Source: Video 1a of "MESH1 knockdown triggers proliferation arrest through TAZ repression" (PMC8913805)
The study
MESH1 is the animal homolog of SpoT, a bacterial enzyme that breaks down the stress signal (p)ppGpp. The authors lower MESH1 levels in human cancer cell lines by RNA interference and examine how the cells respond.

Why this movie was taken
It is one of three time-lapse movies (1a-c) that accompany a cell-count experiment. H1975 human non-small cell lung cancer cells stably carry histone H2B-mCherry, which labels nuclei red, and were then transfected with siRNA. The treatment is not given in the caption or on the frames. As the first of the three, this is probably the nontargeting control siRNA (siNT), with MESH1 siRNAs in the others, but this is unsure; the main text mentions inducible shRNAs, whereas the figure legend says siRNAs. Single panel, red fluorescence only, Incucyte S3 imager, one image every 8 h for 5 days after siRNA treatment. The printed clock runs from 0d 0h to 5d 0h. Field 1.21 x 1.29 mm; scale bar 400 µm.

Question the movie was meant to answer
How do the number and distribution of labelled nuclei behave over five days in this condition?

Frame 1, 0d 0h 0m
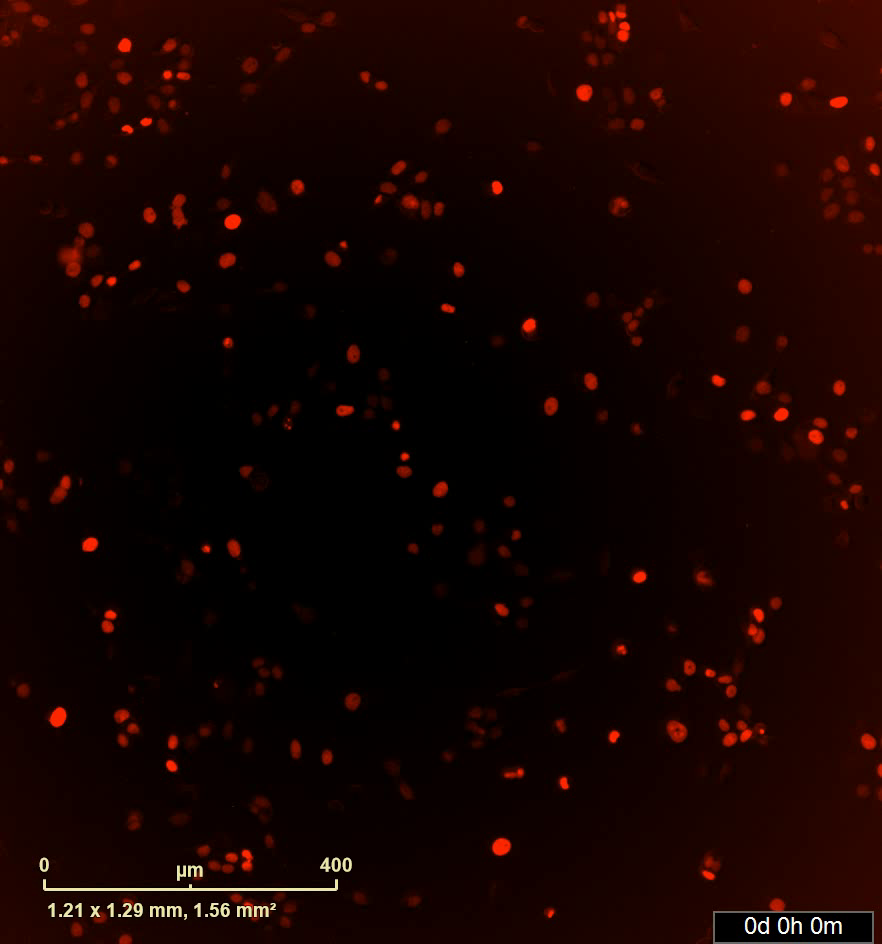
These are H1975 lung adenocarcinoma cells, an epithelial line that carries activated mutant EGFR and normally divides repeatedly while attached, so daughters stay close and build islands. H2B-mCherry is built into nucleosomes, so each labelled body is one cell's chromatin. Counting nuclei therefore reports the balance of division and death, while compact chromatin can mark either mitosis or dying cells. The experiment asks whether that balance depends on MESH1, which other work has shown to be an NADPH phosphatase in human cells. siRNA destroys mRNA first and existing protein must then decay, so any knockdown effect should take a day or more. This movie is probably the nontargeting control, though that is unconfirmed.

At the start the population is sparse: roughly 200 or more nuclei lie singly or in loose clusters, with wide cell-free ground between them, so space should not yet limit growth. Most nuclei are smooth ovals, consistent with interphase. Their H2B signal varies strongly even between neighbours, probably because transgene expression differs from cell to cell. Some close pairs may be recent sisters, but one frame cannot prove it. A few small, very bright or speckled nuclei, including one broken into dots, suggest some death, perhaps from plating or transfection stress.

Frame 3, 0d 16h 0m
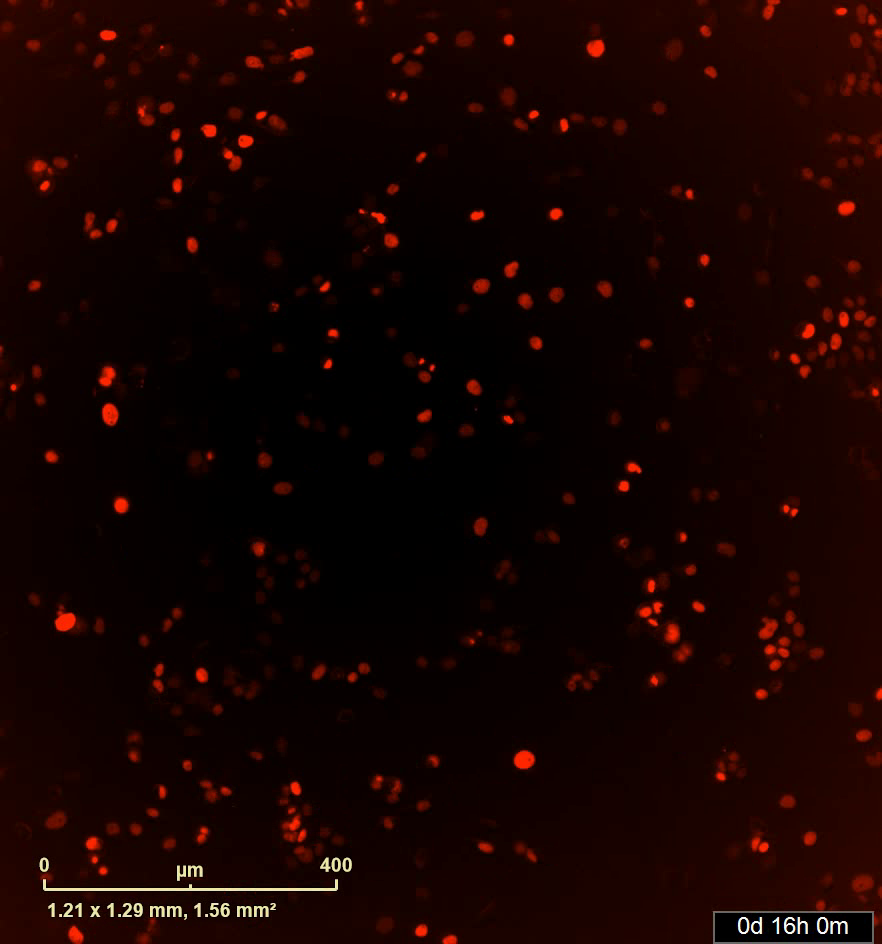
The cells remain viable and are already expanding, with division outpacing loss. Over ground seen at both times, nuclei rise by roughly a fifth to a third by 16 h, and tight groups of small ovals fit daughters staying together. A condensed, notched H2B body at 8 h is consistent with mitosis and is probably followed by the close, compact pair seen near its place at 16 h. Mitosis lasts about an hour in most human lines, so 8 h sampling catches few divisions and cannot prove lineages.

Between 8 and 16 h, widely separated nuclei shift the same way by roughly 125 µm, so the imaged field moved. This is not collective migration. Neighbours also change spacing, implying individual crawling. Irregular or fragmented bright chromatin shows that some death continues. Sixteen hours is probably too early for protein depletion to reveal a strong siRNA effect, so this early growth says little about MESH1.

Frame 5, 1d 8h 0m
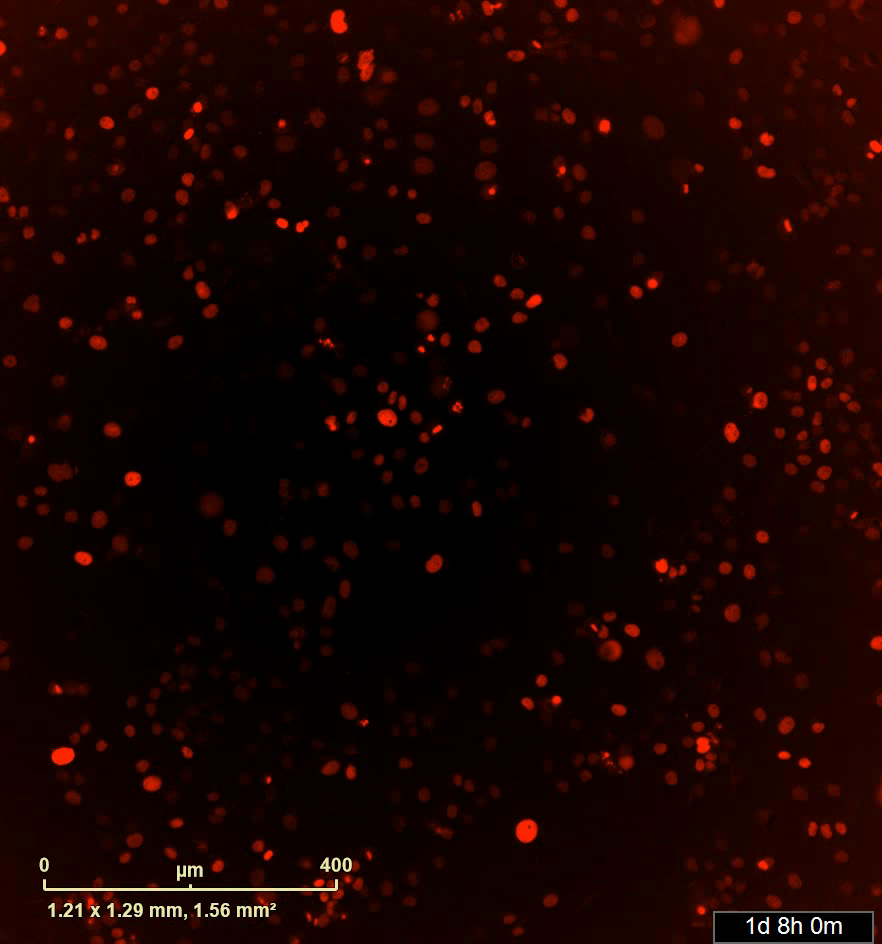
The population is now clearly growing. By 1d 8h nuclei are visibly more numerous than at 16 h, and the gain runs across most of the field, including many dim nuclei in ground that looked nearly empty. The field shifts again, but cells entering at its edges could not easily explain so broad a rise, so division is probably outpacing death; slight refocusing may reveal some faint nuclei.

The cells are also spreading. Several tight groups have loosened, and the island at the right margin now has more, wider-spaced nuclei, as expected if daughters flatten and crawl apart after dividing. A few compact, bar-like H2B bodies fit metaphase plates, while speckled or broken chromatin within some clusters points to continued, scattered death.

One very large, bright nucleus stays single throughout, its dark spot probably a nucleolus. It may be polyploid and arrested or slow-cycling. At 32 h nothing suggests a population-wide block, which fits a control but cannot identify the siRNA.

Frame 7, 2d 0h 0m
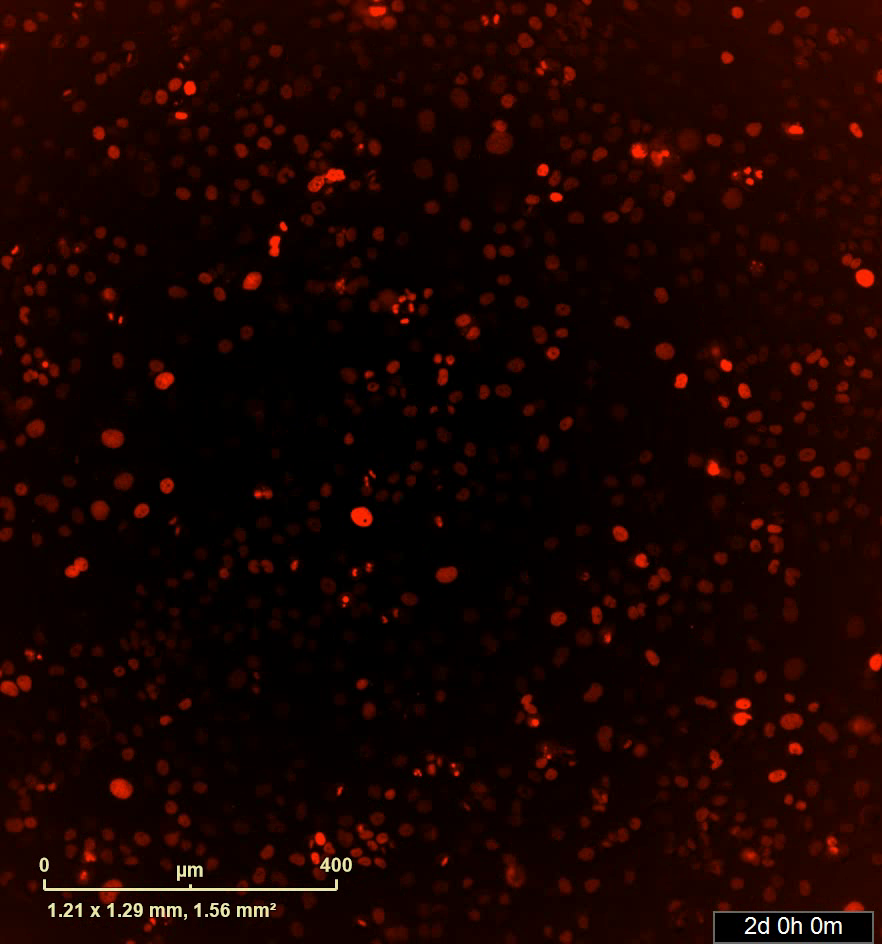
The population is still in active growth at two days, with division outpacing death. Nuclei are clearly more numerous at 1d 16h and again at 2d 0h, and many dim nuclei now fill ground that was open. Islands are growing toward one another, but gaps remain, so crowding probably does not yet limit division. Compact bars and close, matching pairs fit mitosis and recent sisters. Scattered speckled or broken chromatin shows that death continues at a low level, alongside growth.

One earlier reading weakens. The very large, bright nucleus near the lower edge is probably the bright touching pair seen at 1d 16h, so it may have divided or become bilobed rather than stayed arrested. No equally bright pair is evident near its expected place at 2d 0h, so its fate is unclear. Another large nucleus, near the centre, does stay single.

By 48 h siRNA has often depleted its target, so the absence of visible slowing fits a control without proving it.

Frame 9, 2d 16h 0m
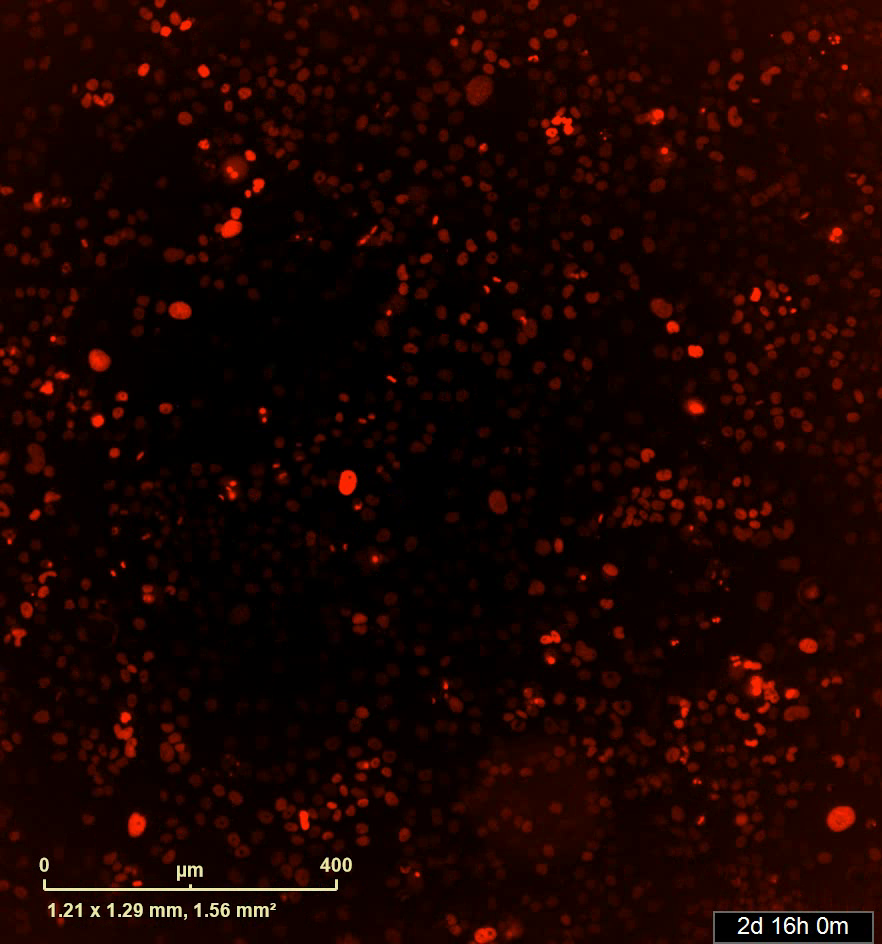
The population is still expanding at 2d 16h, with division clearly outpacing death. Nuclei increase again at 2d 8h and 2d 16h, and islands are merging into a near-continuous sheet. In the sparse area left of centre, two neighbouring ovals at 2d 0h are probably the source of four smaller nuclei at 2d 8h, which have moved apart by 2d 16h. That fits division, then daughters flattening and crawling apart, though 8 h gaps prevent proof.

Growth is uneven between cells. The large nucleus near the centre stays single while its neighbours multiply, as do two other big ones to its left, strengthening the idea of polyploid, slow-cycling or arrested cells. Many nuclei in the dense islands are now small and closely packed, probably from recent divisions and crowding, but open ground remains.

Bright clumps and fragmented chromatin show continued death, still a minority. Growth well past two days argues against a strong block to proliferation, consistent with a control.

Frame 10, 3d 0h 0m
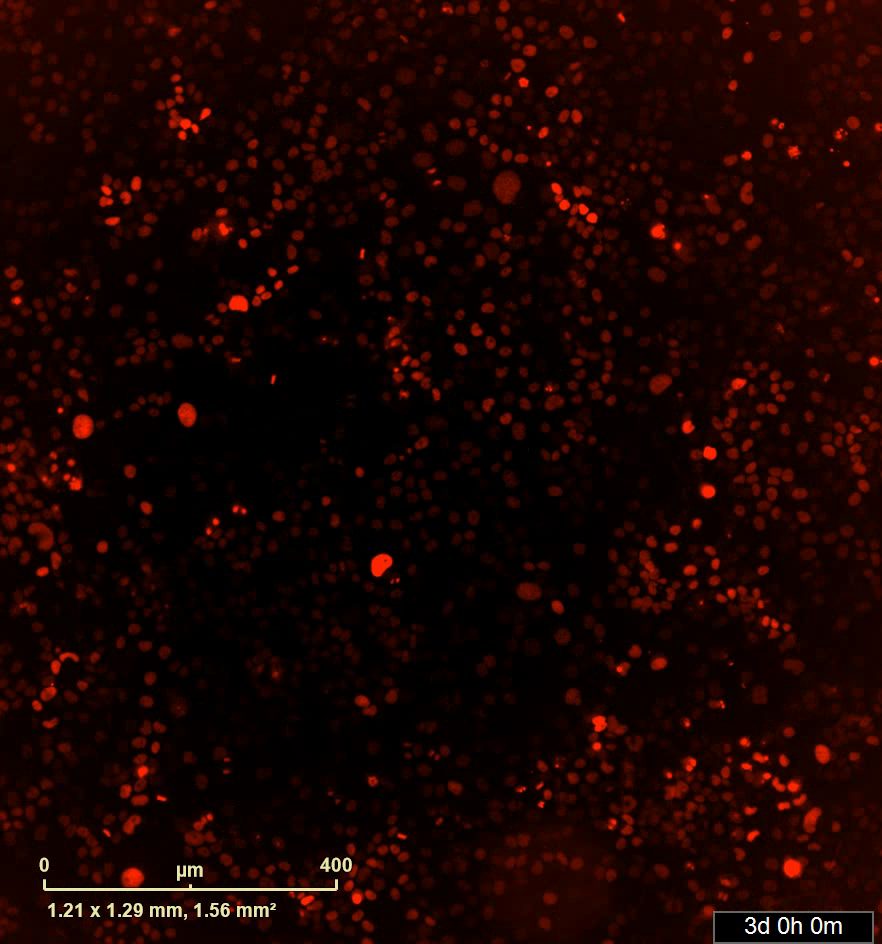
The population is still growing at three days, with division continuing inside an increasingly crowded sheet. Widely separated landmark nuclei shift together by about 120 µm, so the field moved again, but over the ground seen at both times nuclei still rise by almost a fifth in 8 h. Compact bars in the sparser area left of centre and above it fit metaphase plates, so division supplies the gain. Tight groups in the upper part of the field, including a bright one right of centre, have opened into looser rows and patches, as daughters flatten and move apart.

The large nuclei still do not multiply. The bright central one stays single but goes from a smooth oval to a notched shape, with small condensed bodies lying against the notch, so it folded, became lobed or was indented by a neighbour without evident division.

In the lower right, a bright clump is replaced by separate nuclei, perhaps through dispersal or loss of dead cells. Crescent nuclei there suggest squeezing by neighbours or vacuoles. Fragmented chromatin remains a minority, so there is still no wave of death.

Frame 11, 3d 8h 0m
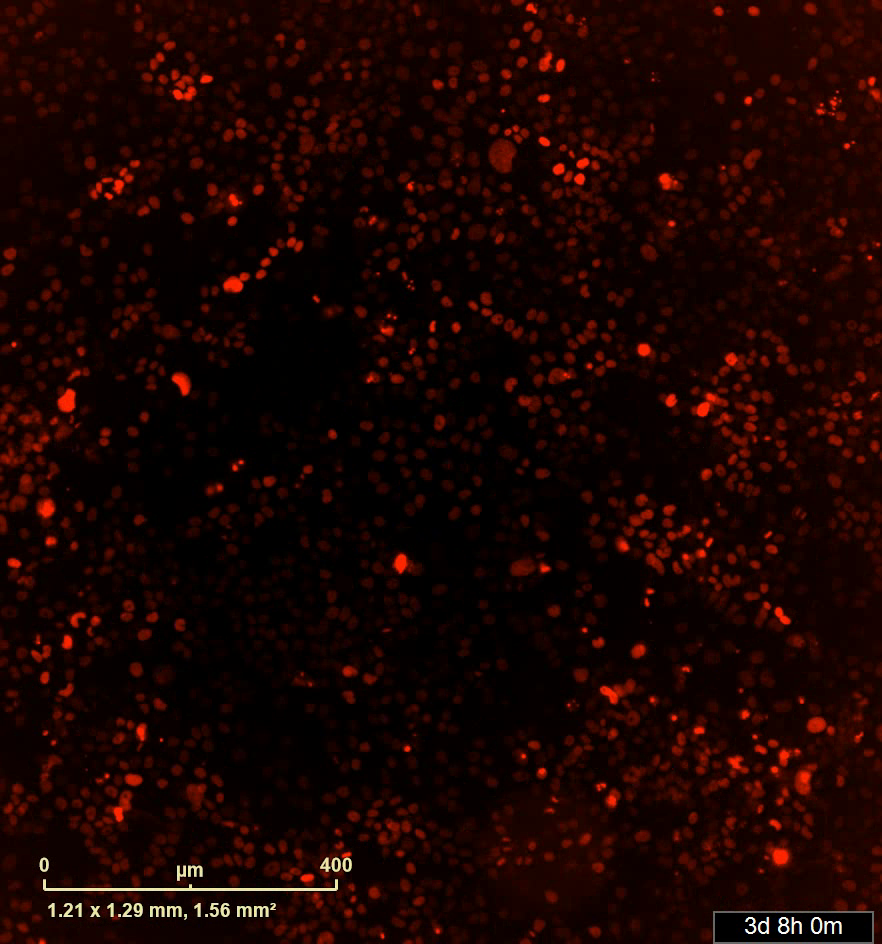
The sheet is still dividing and filling in, but its largest cells are changing most. The two big nuclei left of centre, smooth ovals eight hours ago, are now a crescent and an irregular notched body, while the notched central one looks smaller and more compact and has moved relative to its neighbours. None has clearly divided. The new crescent was already bean-shaped at 2d 8h and smooth between, so such indentation can come and go. Crowding, a vacuole or an engulfed cell could indent a nucleus; cell rounding or early death could compact it. Nuclei alone cannot distinguish these, so "arrested" may no longer be enough to describe these cells.

Division continues around them. Several small nuclei lie near where metaphase-like bars stood at 3d 0h in the sparse area, and one tight pair below has become larger and dimmer, as expected when daughters decondense and flatten. Over shared ground, nuclei rise by a little over a tenth, although the view moves about 40 µm. Broken chromatin, including a cluster of dots at upper right, shows scattered death, not a population-wide collapse.

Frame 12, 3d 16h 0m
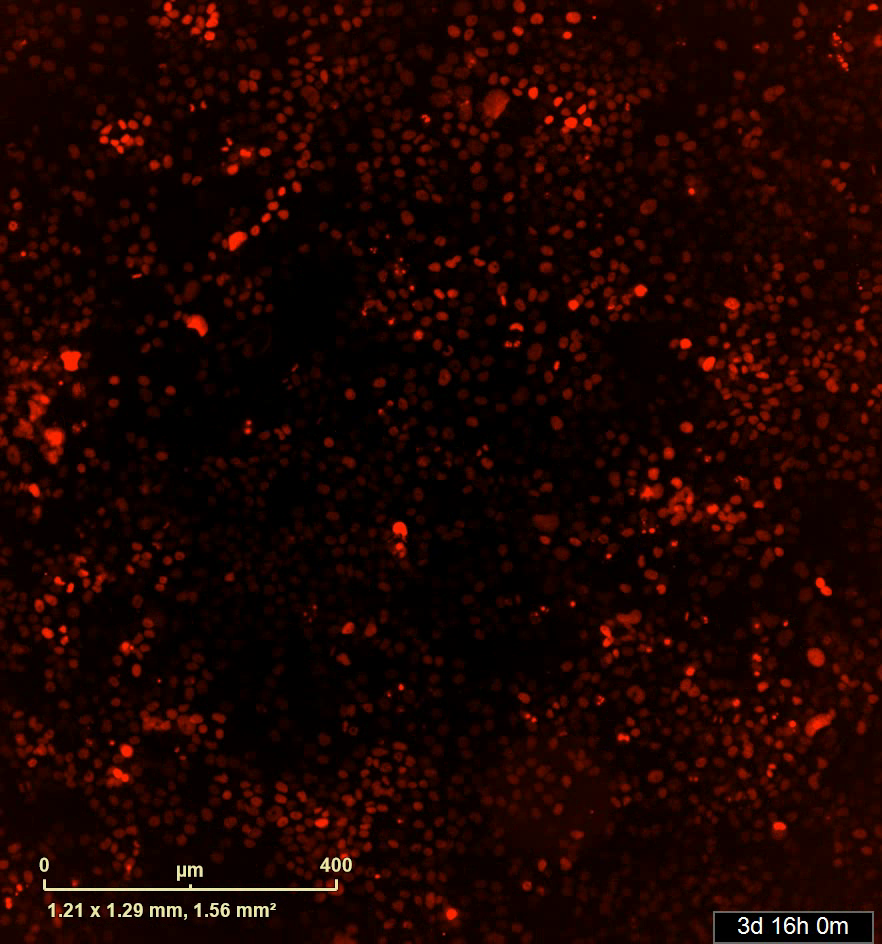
The sheet is still proliferating at 3d 16h, and condensed mitotic chromatin shows it directly. A single sharp H2B bar left of centre fits a metaphase plate, others lie elsewhere in the sheet, and near the lower-left margin two parallel bars about 10 µm apart look like separating anaphase chromosome sets. Small nuclei remain closely spaced through much of the field. The view moved by about 70 µm, but over shared ground nuclei still rise by roughly 15%.

The large nuclei are being reshaped without clear division. The crescent left of centre persists but broadens, so its indentation is not a brief distortion; the nucleus near the left margin becomes more deeply concave, as if pressed by neighbours or vacuoles. The central one now has a rounded cap with irregular bodies beneath it. Fragmentation would favour death, but overlapping cells could look the same.

In the crowded left-margin island, brighter, blurred nuclei overlap, probably because cells are piling up. Fragmented chromatin remains scattered, so crowding has not produced a visible wave of death.

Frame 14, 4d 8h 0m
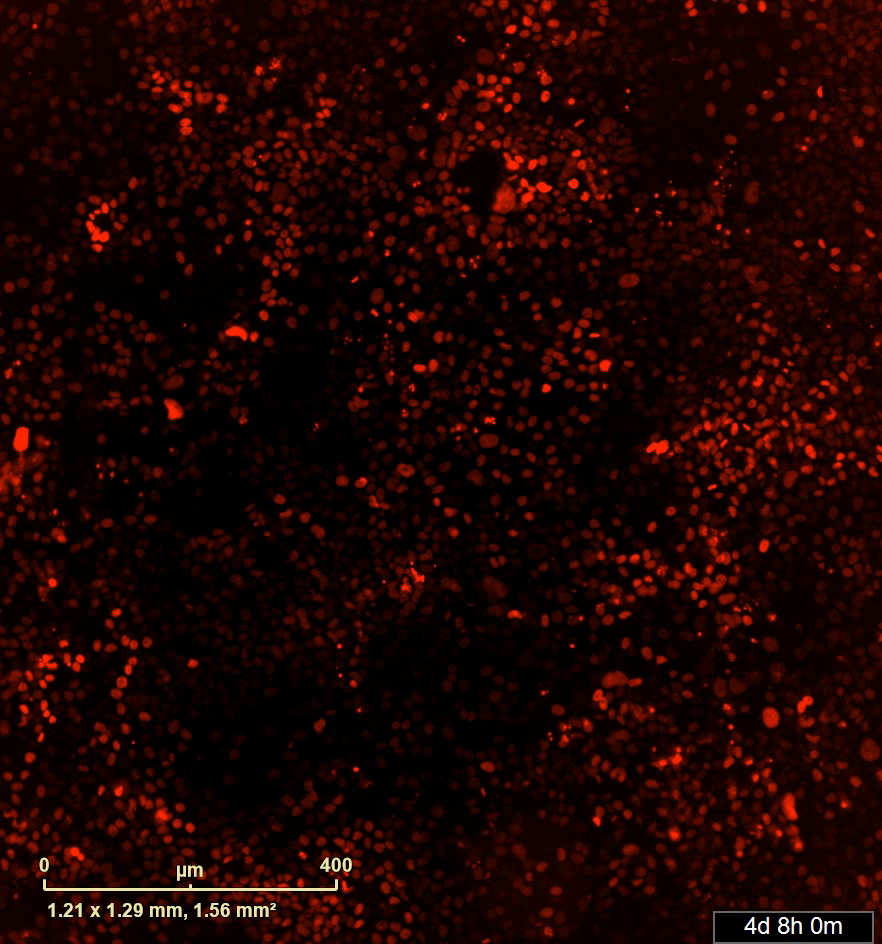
The sheet is still gaining cells, and broadly: over shared ground, nuclei rise by nearly a fifth in 16 h, about equally across the field. On the right the island becomes a broader, denser field of small nuclei, where bright bars fit metaphase plates; the island below it loosens, as expected when piled-up daughters flatten and crawl apart. More than four days after transfection there is still no sign of a population-wide block, though patches with few visible nuclei persist.

The fate of the central large cell is now clearer. Its nucleus narrows at 4d 0h, and bright irregular fragments with specks take its expected place by 4d 8h, so it most likely died. The big oval at lower right and the giants on the left persist undivided, so death is not shared by all. The crescent giant left of centre is now a blunter, notched wedge, while another giant above it, at the end of a chain of small nuclei, has itself become a crescent.

A nucleus-free void about 50 µm across now borders the large nucleus near the top, and the upper-left island keeps the ring it already had at 3d 16h. Vacuoles, fluid domes or local cell loss could explain these; nuclei alone cannot decide.

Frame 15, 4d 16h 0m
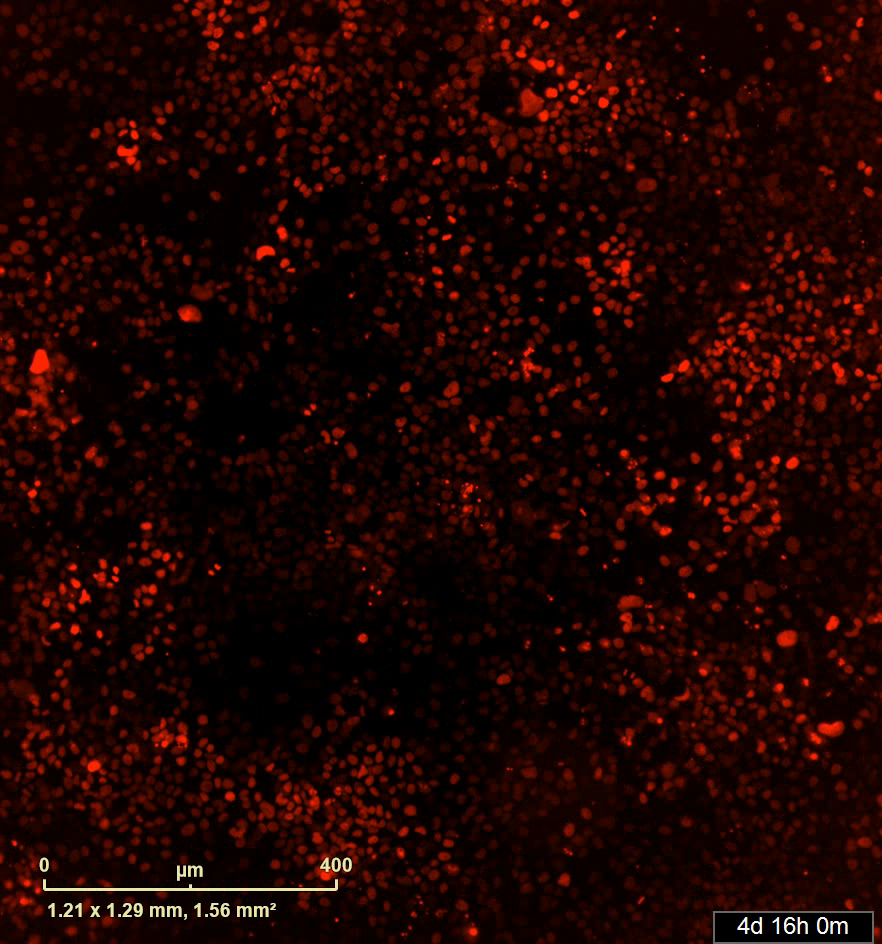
The sheet persists and is locally remodelled, with neither a collapse nor a clear burst of growth. The view moves by about 120 µm, but over shared ground separable nuclei rise by only about 2% and the area filled by nuclear signal by about 7%. Growth is probably slowing as the sheet fills, although overlap hides new nuclei. A loose arc of nuclei between the top giant and the right-hand island gathers into a tighter, fuller cluster, probably by division, crowding or both. At that island's edge, a bright, lumpy body becomes two separate ovals; two separate nuclei already stood there at 4d 0h, so these are two neighbours that overlapped and parted, not a new division.

The ring-shaped island at upper left contracts around a smaller gap, so its opening changes within hours, as expected if cells crawl or a vacuole or fluid dome shrinks. The void beside the top giant persists. The upper left giant stays a crescent, while the one below it, crescent at 3d 16h, rounds up; neither visibly divides.

Death remains scattered: many upper-right specks have spread or cleared, while a new rosette of dots below and left of the right island marks fresh fragmentation.

